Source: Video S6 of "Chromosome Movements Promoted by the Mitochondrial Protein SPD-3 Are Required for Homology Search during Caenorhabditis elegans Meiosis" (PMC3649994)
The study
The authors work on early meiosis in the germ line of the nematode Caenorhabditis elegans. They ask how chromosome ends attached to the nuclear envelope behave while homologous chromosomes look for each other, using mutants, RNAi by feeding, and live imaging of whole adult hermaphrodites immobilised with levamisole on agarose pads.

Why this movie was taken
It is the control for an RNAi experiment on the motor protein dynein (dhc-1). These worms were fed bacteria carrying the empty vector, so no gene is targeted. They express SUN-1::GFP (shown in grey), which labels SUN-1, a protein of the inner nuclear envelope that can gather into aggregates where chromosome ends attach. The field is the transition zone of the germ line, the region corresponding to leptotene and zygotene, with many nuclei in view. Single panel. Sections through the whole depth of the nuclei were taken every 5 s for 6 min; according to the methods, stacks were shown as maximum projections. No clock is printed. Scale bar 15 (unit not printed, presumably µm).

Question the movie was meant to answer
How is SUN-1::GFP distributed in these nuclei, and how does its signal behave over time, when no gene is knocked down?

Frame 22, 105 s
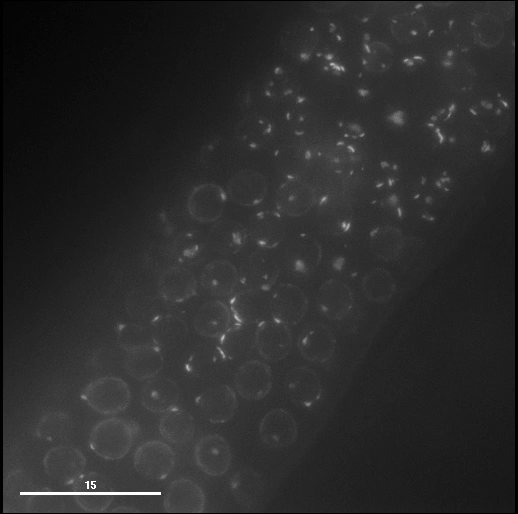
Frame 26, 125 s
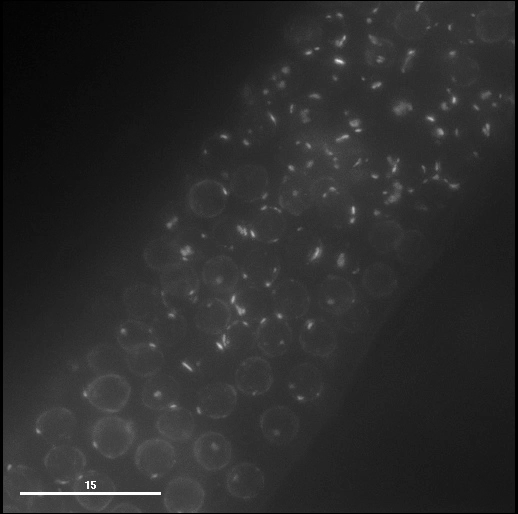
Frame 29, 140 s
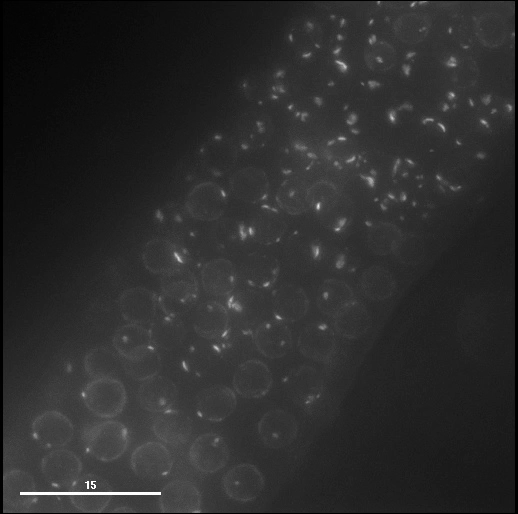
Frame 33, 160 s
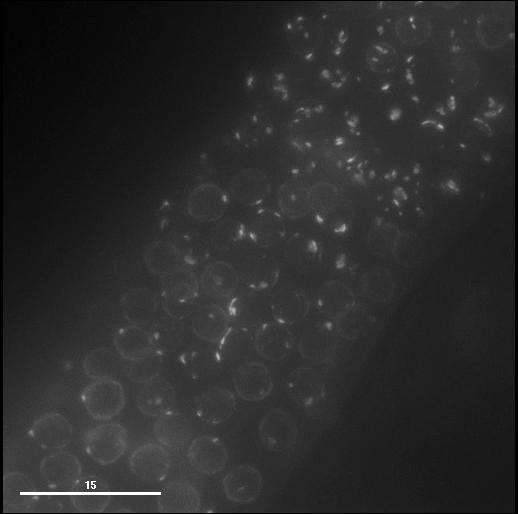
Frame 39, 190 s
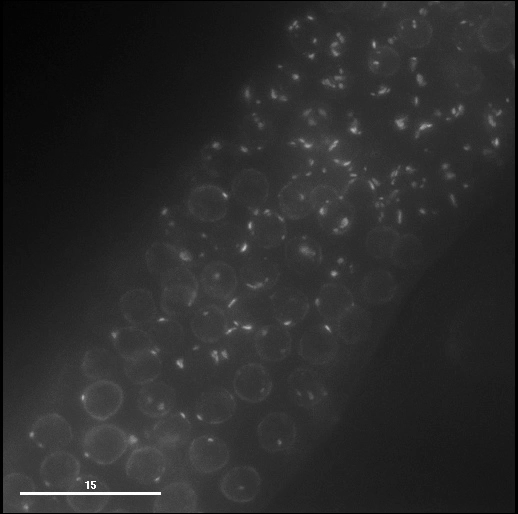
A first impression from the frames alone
One nucleus appears to be drawn to a point twice at a similar site, the second time as a thin SUN-1 spike that recoils. Seen: this nucleus tapers toward a SUN-1 focus at about 100-120 s and rounds up by about 125-160 s, still showing a focus on roughly the same side of its rim. At 245-250 s a nucleus in the same tissue position grows a narrow spike about 0.9 µm long, which is back near the rim by 265-270 s. By position the two are probably the same nucleus. Known: SUN-1/ZYG-12 connects to dynein, and moving aggregates have been reported to bulge the envelope. Inference: a single attachment site that slides little may be loaded repeatedly, so low mobility along the rim need not mean low force. This would separate pulling on a site from its sliding along the envelope. The first episode overlaps recovery from the body twitch, but the second does not.

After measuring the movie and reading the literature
Nuclei drawn out, released and drawn out again
In live worm germ lines one control nucleus put out a thin spike that went back within about 15 seconds, about 1.3 µm along the rim from where it had earlier looked pointed, and a nucleus in a second, wild-type movie was drawn out at a SUN-1 spot, released and drawn out again.

In early meiosis, SUN-1 spots on the nuclear envelope mark where chromosome ends are coupled to motors outside. The first reader thought one nucleus was pulled twice at one site that hardly slides. That link fails, but part of what was seen is real.

The nucleus is one nucleus, followed from 90 s to the end. The spike, 1 event, is the strongest part. At 245 s a small patch lies on the rim. At 250 s signal joined to the rim reaches 0.90 µm out; it shortens to 0.64, lengthens to 0.85 at 260 s, and is nearly gone at 265-270 s. Allowing for rim thickness it is about 0.6-0.7 µm long. The flared base and unbroken neck make an overlaid aggregate from another nucleus unlikely.

The spike is about 1.3 µm along the rim from the earlier bright focus, which had vanished at 225 s. It could be another aggregate, or the same one returned; the projection cannot tell. 

The earlier tapering is weaker than it looks. The nucleus was already oval after the worm's jolt, before any focus appeared. By eye it is pointed at 100-125 s and again near 165-180 s, and one outline fit agrees. When the bright focus is given no extra weight, the deviation disappears, 0 of 24 frames, as in a neighbour with a static focus; but this test also misses the obvious spike. An inner-edge test failed its control too. Pointing at 280-295 s, with no visible focus, is better supported, but crowding could cause it.

Repeated draw-out is clearer elsewhere. In wild-type Video S3 one nucleus has a SUN-1 spot that stands off the rim on a short neck at frames 10-14 (0.74-0.96 µm), returns (0.48-0.59 at 15-18) and stands off again at 19-22 (0.74-0.90). The spot is bright when retracted too, so glare is not the whole cause. 

Pulling is the best explanation, and is inferred. Dependence on dynein is untested: my detectors miss the known spike, and the control movie's rate of pointed outlines (8/147, two of them errors) is no higher than with dynein knocked down (8/112). I make no claim beyond these two nuclei.

The source paper, in the text searched, Figures 6, 7 and S4, and Text S1, does not describe envelope shape. Bulging by SUN-1 aggregates was published in 2010. What is left is the narrow, fast, retracting form and its repetition in time: a modest extension of a known effect.

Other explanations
1. Spike is an aggregate of another nucleus overlaid by projection: about 12%. For: z-stacks are projected. Against: patch on this rim one frame earlier, flared base, unbroken neck, no second rim. 
2. The earlier focus left the imaged depth and came back about 35° away, so one aggregate did both: about 30%, a sub-case of pulling. Against: dimmer on return; sections are said to span the whole nucleus. Cannot be settled. 
3. Passive shape: stretch from the jolt or crowding. About 50% for frames 19-26, where ovalness precedes the focus; about 35% for 57-60, with no visible focus; about 10% for the spike. Many S3 and S8 tenting hits are faceted where nuclei touch. 
4. Glare of the bright focus mistaken for tapering: about 35% for frames 22-45 (a check supports it); not for the spike, whose tip at frame 51 is about as bright as the rim. 
5. Smear by movement during the stack: about 8%; the rest of the rim is sharp for three frames. 
6. Bleb or budding: about 8%; return to the rim argues for recoil.

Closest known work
PMC2991264 (Baudrimont 2010; opened, passages read) is nearest: same worm, marker and stage; SUN-1 aggregates move outward, bulge the nuclear membrane and pull chromatin out through cytoplasmic forces. Left as new: the thin, quickly retracting spike, and draw-out/release/draw-out followed in time on one nucleus. Only passages were read, so its movies could show the same. 
PMC10337908 (opened, passages): dynein- and LINC-driven envelope deformation and collapse, but in lamin-depleted late prophase. 
PMC5920155, PMC9908027, PMC6823321 (opened by keyword): no relevant match. 
PMC8656277 (abstract only): yeast, actin-linked telomere motion with envelope deformation. 
Wynne 2012 and Sato 2009 are leads from memory, not read.

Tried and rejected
Phase correlation of the whole region locked to the scale bar. Two spike detectors, the first flagging 85/167 to 179/287-296 nucleus-frames per movie, the second 16-63 hits per movie mostly ordinary rims; neither count is used, and the second did not list the spike frames among the hits printed. Inner-edge test and capped contour test each failed a control, but both count against a firm number for the early tapering. Deviations near 75° in frames 60-70 are jumps to the touching neighbour.

